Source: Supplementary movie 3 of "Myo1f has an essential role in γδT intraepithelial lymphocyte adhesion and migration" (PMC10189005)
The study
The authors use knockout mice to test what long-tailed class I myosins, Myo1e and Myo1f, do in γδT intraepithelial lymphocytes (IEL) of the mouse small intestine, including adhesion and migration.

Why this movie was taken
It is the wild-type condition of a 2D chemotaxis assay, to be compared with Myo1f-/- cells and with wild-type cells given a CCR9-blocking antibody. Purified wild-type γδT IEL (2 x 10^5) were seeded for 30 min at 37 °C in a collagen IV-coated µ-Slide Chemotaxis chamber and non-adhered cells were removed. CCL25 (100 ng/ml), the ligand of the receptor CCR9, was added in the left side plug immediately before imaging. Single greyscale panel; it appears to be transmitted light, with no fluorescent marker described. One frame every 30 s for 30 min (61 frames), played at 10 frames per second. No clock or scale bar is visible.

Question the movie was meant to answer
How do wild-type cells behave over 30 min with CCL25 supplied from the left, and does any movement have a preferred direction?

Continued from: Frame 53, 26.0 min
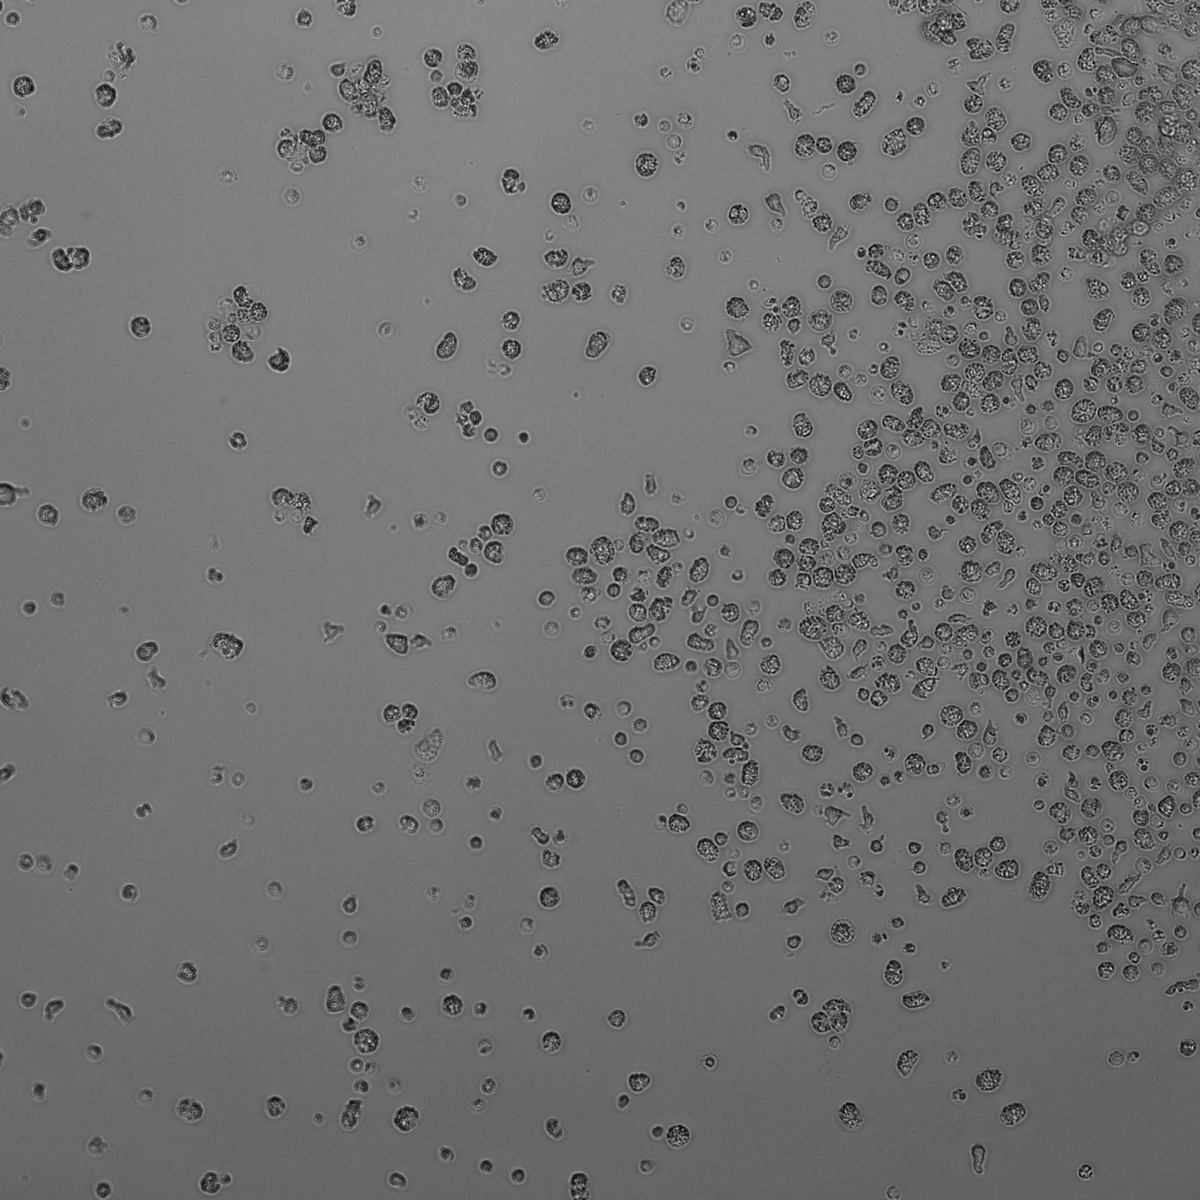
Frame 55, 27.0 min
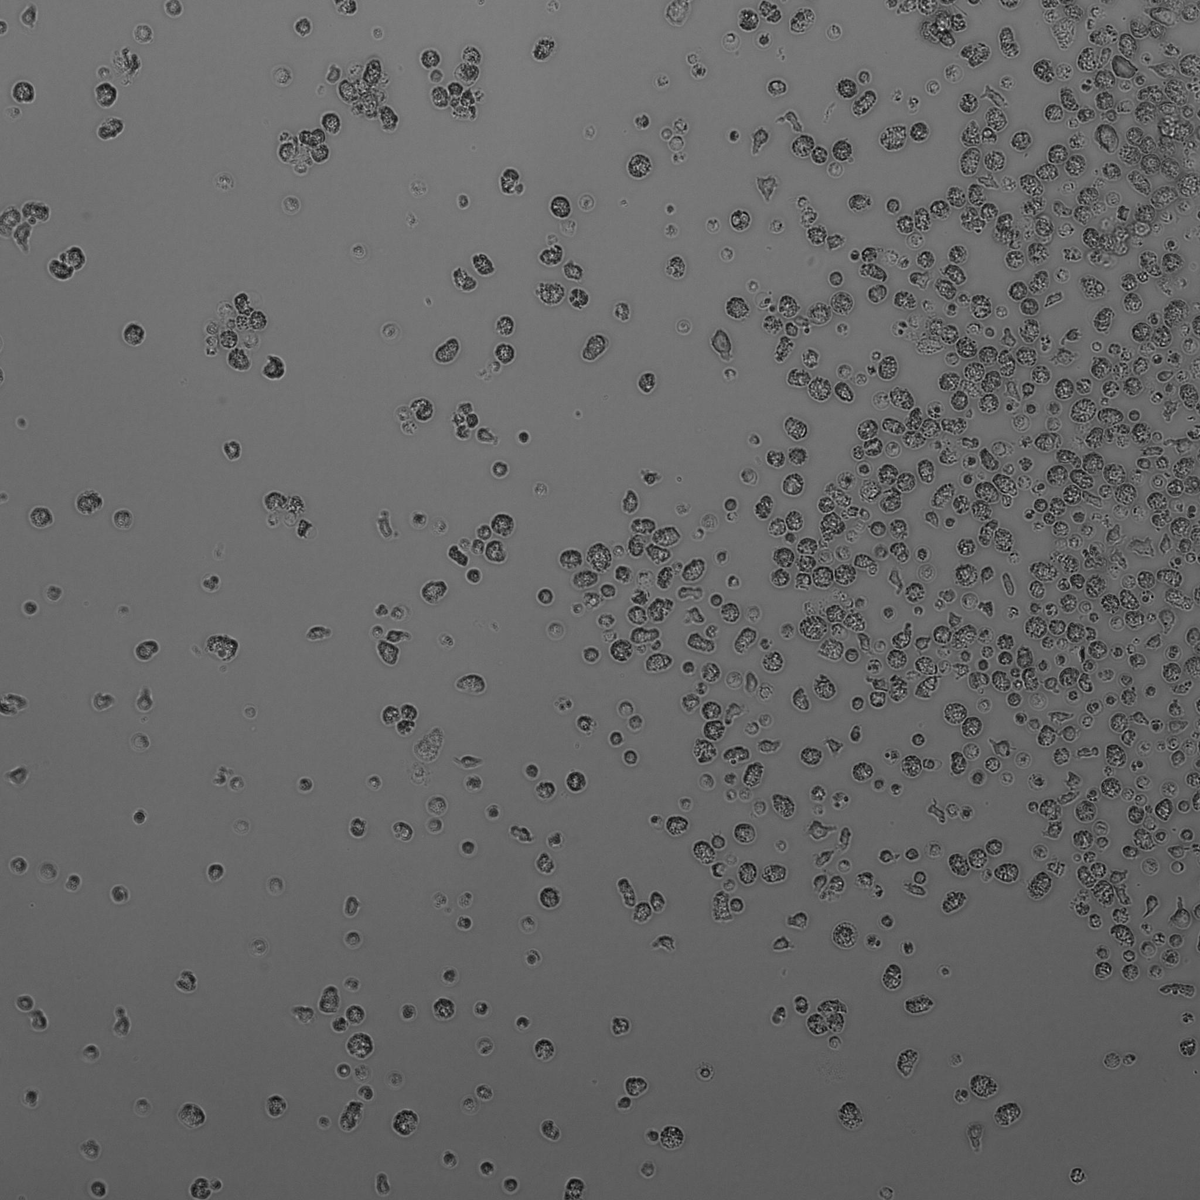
The crowd-edge cell resumes its approach, so its pause was brief. It opens from a triangle into a four-cornered sheet by 26.5 min, then draws in its corners to become a narrow spindle lying mainly across the gradient. It gains about half a body length toward CCL25 while the round cell beside it stays fixed, so probably several actin fronts competed and myosin II contraction then pulled the losers in.

A pronged cell in the sparse region goes through a similar cycle: it compacts into a dark body, then elongates along the gradient and steps toward CCL25. The large tailed cell has left the field on the CCL25 side, ending the clearest sustained approach.

Other crawlers disagree. Two pale cells in the upper gap move crosswise against the round cells' tilt, one becoming three-pronged, while a small tapered cell moves obliquely away. Active crawling thus continues late in the assay, but mixed headings leave CCR9 steering plausible, not established.

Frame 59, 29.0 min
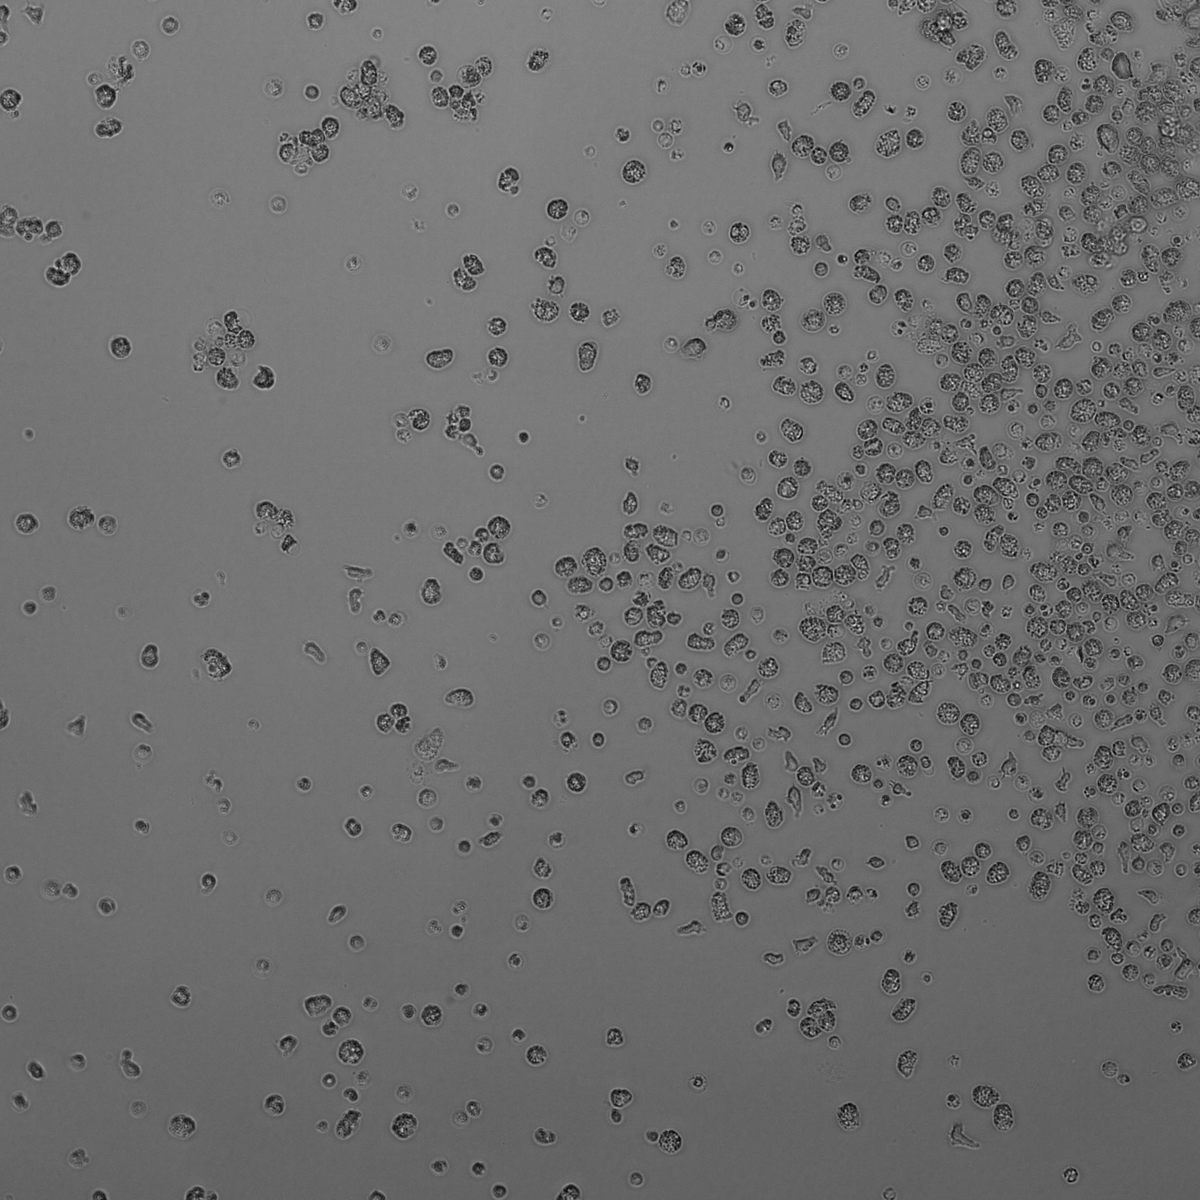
The crowd-edge cell keeps approaching CCL25 for another two minutes, gaining about one body length as its spindle opens into a three-cornered sheet, then ends as a tapered oval.

A large granular cell behind it stays put until 28.0 min, when a small, flattened cell trailing a dark knob appears from the crowd and comes up beside it. By 28.5 min the granular cell has shifted about most of its diameter toward CCL25 and across, with the small cell against its crowd-facing side; by 29.0 min a small body of similar size juts from its CCL25-facing side. The drawn-out outline at 29.0 min is thus probably two cells in contact, with the small one crawling past, rather than the granular cell polarising. The shift is too sudden for the usual drift, so the small cell may be pushing or pulling; an arm of the crowd-edge cell also reaches close at 28.5 min.

A small spiky cell in the gap also gains about a length toward CCL25, against the round cells' sideways tilt, while the oval cell beside it stays fixed. Elsewhere headings still differ: a three-cornered cell in the sparse region probably goes obliquely toward the source, and a flattened cell below the crowd appears to move away.

Motility persists late in the assay. The crowd-edge cell's approach modestly favours CCR9 steering, but its earlier retreat and the mixed headings prevent a firm conclusion.

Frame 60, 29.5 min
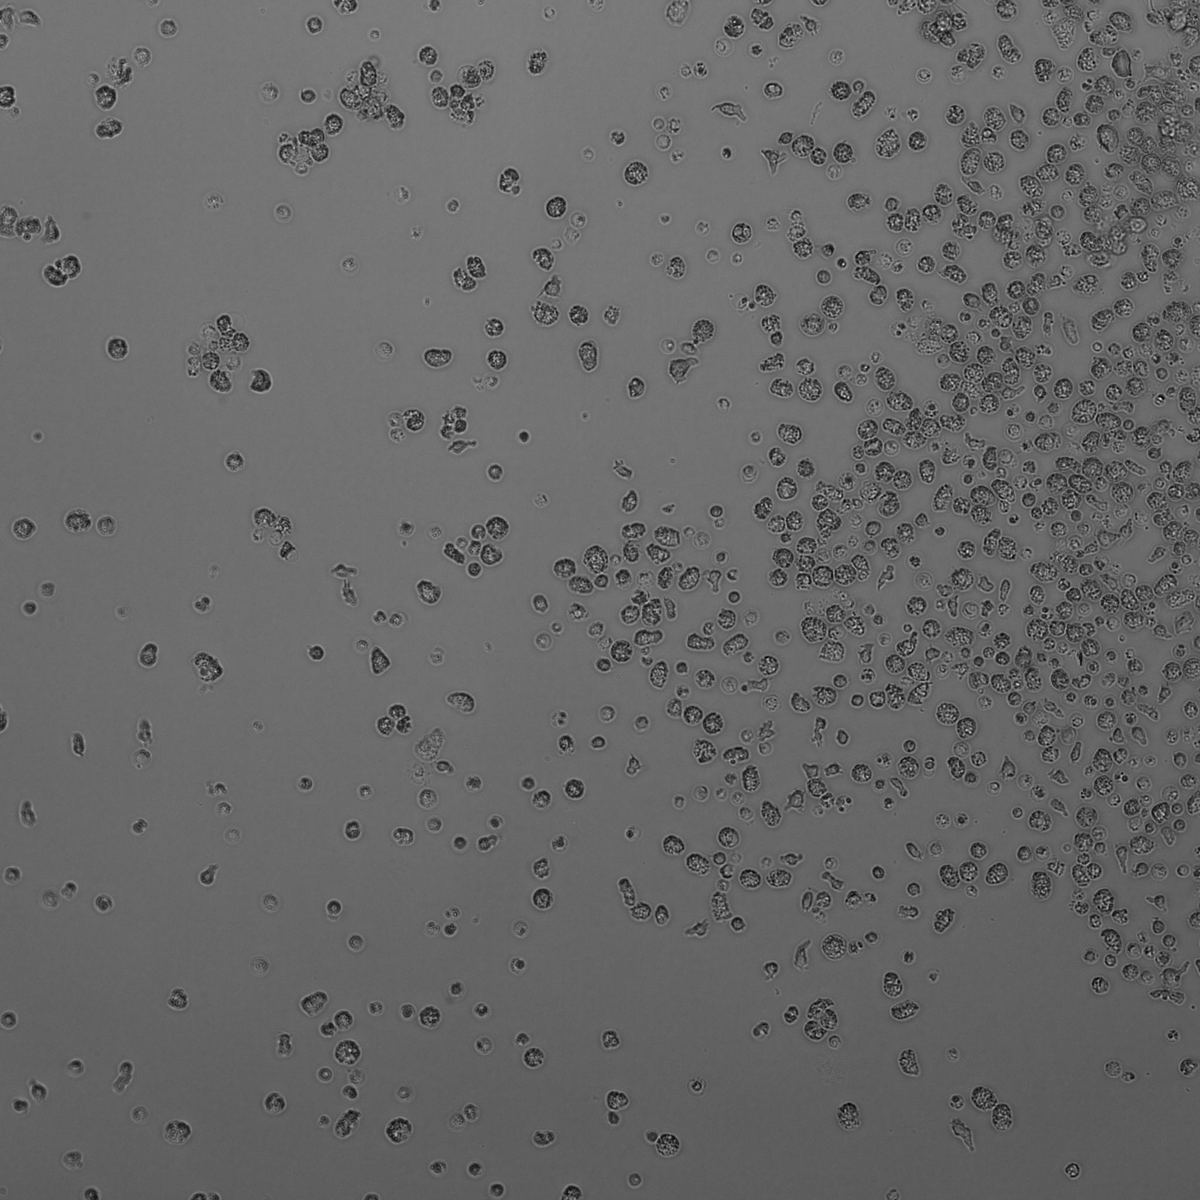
The crowd-edge cell keeps remodelling, and its latest step runs obliquely, more across the expected gradient than along it. Within 30 s it opens from a tapered oval into a broad, pronged sheet and moves most of a body length, gaining less than half a length toward CCL25. The granular cell behind it shifts most of a diameter and is round. The small cell that was in contact with it now lies ahead of it, on the side facing the crowd-edge cell, and a dark knob links the two. This is what towing would look like: the small cell probably crawls forward and drags the larger, unpolarised cell by an adhesive contact at its rear. It lies close to the crowd-edge cell's own tail, so a pull passed on from that cell is possible, though less direct.

Elsewhere, a cell in the upper gap stretches along the gradient with slight approach. A pale curved cell in the sparse region becomes dark and round almost in place, while a round one grows a tail. Most granular cells barely drift. Shape cycling, probably actin- and myosin II-driven, thus persists to the end without a shared heading, leaving CCR9 steering unproven.

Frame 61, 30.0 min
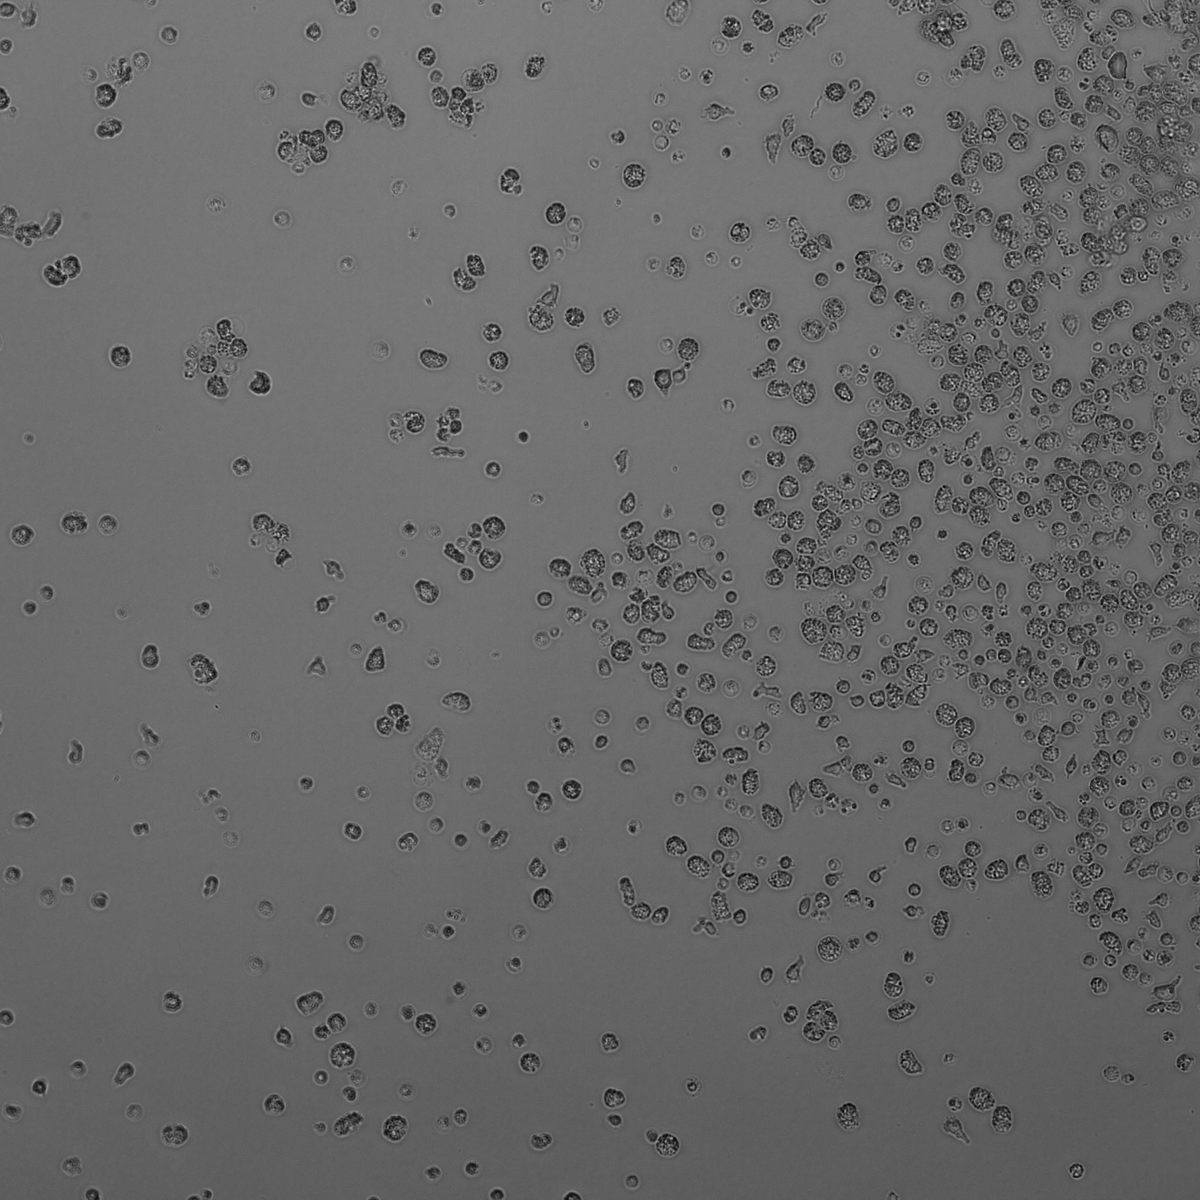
The crowd-edge cell ends the assay still approaching CCL25, moving roughly half to one body length obliquely while contracting from a pronged sheet into a compact body with a short side tail. The granular cell follows by about a diameter and stays round. The small cell between them stays in front of it, still linked through the dark knob, and now appears to touch the crowd-edge cell, while a pale round cell close by stays fixed. The three move almost in parallel, which strengthens towing of the granular cell over polarisation of its own. The small cell is the likeliest tug, with the crowd-edge cell perhaps adding to the pull through this new contact.

Shape switching continues elsewhere. A dark round cell in the sparse region flattens into a three-cornered sheet, a tailed one shortens to an oval, and the three-pronged cell in the upper gap draws out crosswise. A pale cell nearby tapers as it edges toward the source.

Wild-type cells therefore remain motile for 30 min, and some make sustained approaches. Mixed headings, earlier reversals and shared drift leave CCR9 steering plausible but unproven; full track statistics and the CCR9-blocked comparison must decide.

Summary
ΓδT intraepithelial lymphocytes on collagen IV behave as a mixed population: a motile minority crawls while most cells stay round. Crawling probably combines actin protrusion at the front with myosin II contraction behind, on integrin attachments. CCR9 signalling could bias which front wins, but none of these molecules is visible here.

At 0 min most cells are unpolarised, and CCL25 has only just been added. Round cells and whole clumps drift toward the CCL25 side from the start, at about one diameter per 4 min for the first 8 min. The drift then slows more than threefold by 12–14 min and turns more crosswise, while some neighbours stay fixed, so fluid flow is the likely carrier. The large tailed cell first crawls mostly crosswise, then approaches CCL25 from 4 to 14 min, pauses and turns at 14–17 min, and runs steadily toward CCL25 from 17.5 min until it leaves the field at 26–27 min. It covers about 18 body lengths along the gradient, far more than the drift. The crowd-edge cell advances until about 14 min, retreats from 16 to 19.5 min, then approaches again from about 23 to 30 min. Other crawlers go crosswise or away, and shapes turn over within 30–60 s throughout.

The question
The movie answers partly. Wild-type cells clearly adhere, polarise and crawl for 30 min, although most stay round. The population shifts toward CCL25 (compare 0 with 30 min), but this is mostly passive drift that fades while the gradient should be building. The paper's wild-type recording without chemokine also drifts, mainly crosswise and also slowing, so such drift does not need CCL25. In this type of chamber a linear gradient takes 8–12 h to settle, and air bubbles can drive flow (PMC3118187).

After local drift is subtracted, elongated cells that still move head toward CCL25 in about 63% of 3 min steps, a modest bias. The matching figures are about 50% in the Myo1f-/- recording and 36% in the CCR9-blocked one, which barely drifts. This fits CCR9 steering. However, the same cells are biased equally along the crosswise part of the drift, and elongated cells without chemokine are also biased along theirs, so incompletely removed flow could produce it. A directional preference is therefore plausible but unproven, with one field per condition. It needs repeats in flow-free chambers, a uniform-CCL25 control and reversed gradients.

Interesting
1. Crawlers switch between flat, pale, pronged sheets and compact, dark, round bodies within 30–60 s, often without travelling. Competing actin fronts may collapse under myosin II contraction. The switching is clear; the mechanism is a guess. LifeAct imaging at 1–5 s intervals, with Arp2/3 or myosin II inhibitors, could test it.

2. At 28–30 min a small cell leaves the crowd, passes a large granular cell that had not moved, and ends up ahead of it with a dark knob linking the two, while the granular cell follows. A small crawler may tow a larger passive cell through its rear. I am fairly sure they move together, but less sure of towing, as this is one case. Membrane dyes, higher magnification and E-cadherin or CD103 blockade could test it.

3. Large granular cells mostly stay round, while many crawlers are smaller. They could differ in activation, CCR9 level, adhesion, viability or even cell type. The contrast is fairly clear, though the large tailed cell and the crowd-edge cell are as big as granular cells, so size alone does not decide. Live imaging with γδTCR, CCR9, EpCAM and viability labels would relate identity to motility.

